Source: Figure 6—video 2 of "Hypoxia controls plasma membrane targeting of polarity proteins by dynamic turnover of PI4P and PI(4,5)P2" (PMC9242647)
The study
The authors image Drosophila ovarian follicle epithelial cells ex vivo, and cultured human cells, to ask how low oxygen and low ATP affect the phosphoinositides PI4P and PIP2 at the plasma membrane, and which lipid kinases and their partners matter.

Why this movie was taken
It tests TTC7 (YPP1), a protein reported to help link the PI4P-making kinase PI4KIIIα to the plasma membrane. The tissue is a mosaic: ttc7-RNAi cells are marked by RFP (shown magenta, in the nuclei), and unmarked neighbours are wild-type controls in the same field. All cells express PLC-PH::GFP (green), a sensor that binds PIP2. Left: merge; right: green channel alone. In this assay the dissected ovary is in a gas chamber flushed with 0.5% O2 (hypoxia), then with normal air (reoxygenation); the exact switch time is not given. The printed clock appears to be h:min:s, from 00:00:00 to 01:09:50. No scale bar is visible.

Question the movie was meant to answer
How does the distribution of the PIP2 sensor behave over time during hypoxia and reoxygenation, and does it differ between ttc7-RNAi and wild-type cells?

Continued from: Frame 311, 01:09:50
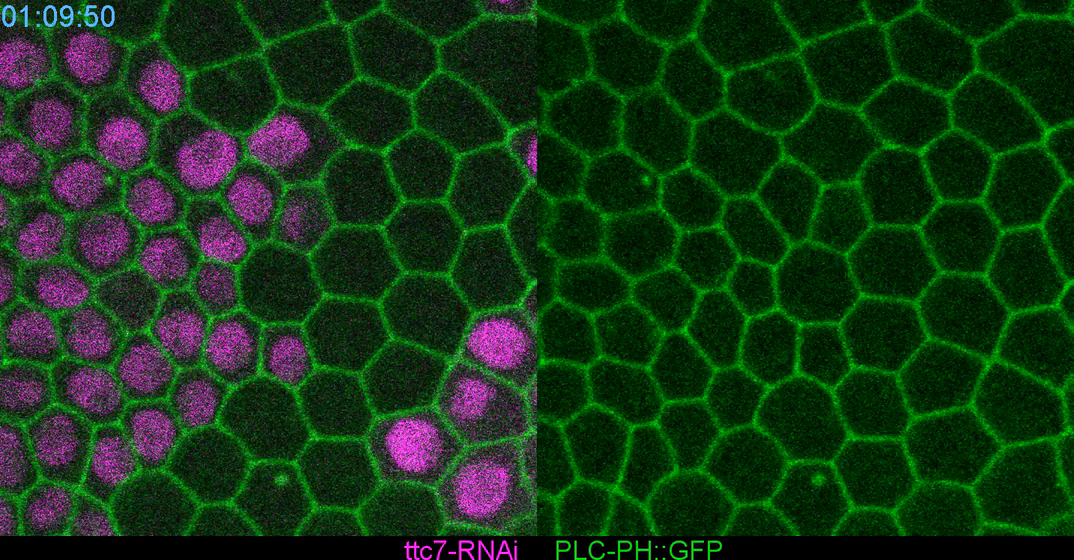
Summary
Follicle cells maintain plasma-membrane PIP2 by ATP-dependent resynthesis through PI4P, which balances continual removal. At 00:00, PLC-PH::GFP outlines both genotypes. In the large ttc7-RNAi clone, the sensor begins leaving borders after about 14 minutes, border contrast is halved by about 23 minutes, and little is detectable by 35 minutes. Wild-type borders begin to weaken at about 22 to 24 minutes, are halved at about 32, and have mostly faded by 50. The last borders, in the separate RNAi group and nearby wild-type cells, go by about 57 minutes, leaving the sensor diffuse in cytoplasm and nuclei.

The change in clock style at 01:01:00 probably marks the return of air. Free sensor brightens from about 01:01:40. The first wild-type outlines reappear at 01:02:30 at the edge beside the separate RNAi group, and most wild-type borders pass half strength between 01:03:20 and 01:04:30. Large-clone borders emerge from about 01:04:30, reach half strength at about 01:05:30 and about 95% by 01:08:40. By 01:09:50 both genotypes are near their starting state. The simplest explanation is that falling ATP starves PI4P and PIP2 synthesis, and that TTC7 helps PI4KIIIα keep up.

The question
The movie clearly shows reversible PIP2-sensor loss and return in both genotypes. It answers the comparison only partly. At the edge of the large clone, ttc7-RNAi cells lose half their membrane sensor about eight minutes before adjoining wild-type cells and regain half about 1.5 minutes later, refilling at about half the speed, then nearly catch up. The lag in loss is a step at the clone edge, with no gradient on either side, which favours a cell-autonomous effect. Knockdown therefore appears to speed depletion and slow recovery, without abolishing resting or recovered PIP2. PI4KIIIα-RNAi cells, in another movie of the study, show the same pattern with this sensor.

The separate RNAi group, which keeps its borders longer than most wild-type cells and recovers only about 20 seconds behind its neighbours, does not fit the early-loss pattern, so region or cell state also matters. This is one field with an unmarked gas switch, and neither PI4P, PI4KIIIα nor ATP is imaged, so the mechanism is inferred.

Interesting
1. Nuclear RFP spreads through RNAi cells well before PIP2 borders vanish (half-way at about 10 against 23 minutes in the large clone), then reconcentrates slightly before most large-clone borders return. Nuclear import may fail at milder energy stress than PIP2 synthesis. The redistribution is fairly certain, and it recurs in other RNAi movies of the study; its cause is less so. Test: image an ATP sensor with a nuclear-import reporter in both genotypes.

2. The separate RNAi group resists longest despite its brighter RFP. If RFP tracks driver strength, weaker knockdown is unlikely. Its RFP also leaked about nine minutes later than in the large clone, so its energy supply probably fell later, and part of the large clone's early loss could share that regional cause. Confidence is low. Test: measure TTC7 per cell and repeat with many clones at varied positions.

3. Recovery sweeps across the sheet from the edge beside the separate RNAi group, preceded by a brightening of free sensor in the same direction, while loss shows no such spread outward from the clone. Patchy recovery also occurs in an all-wild-type movie of the study, so it does not need a clone. Uneven return of oxygen is likely but not measured. Test: map oxygen, ATP and pH during reoxygenation, and rotate the tissue in the chamber.

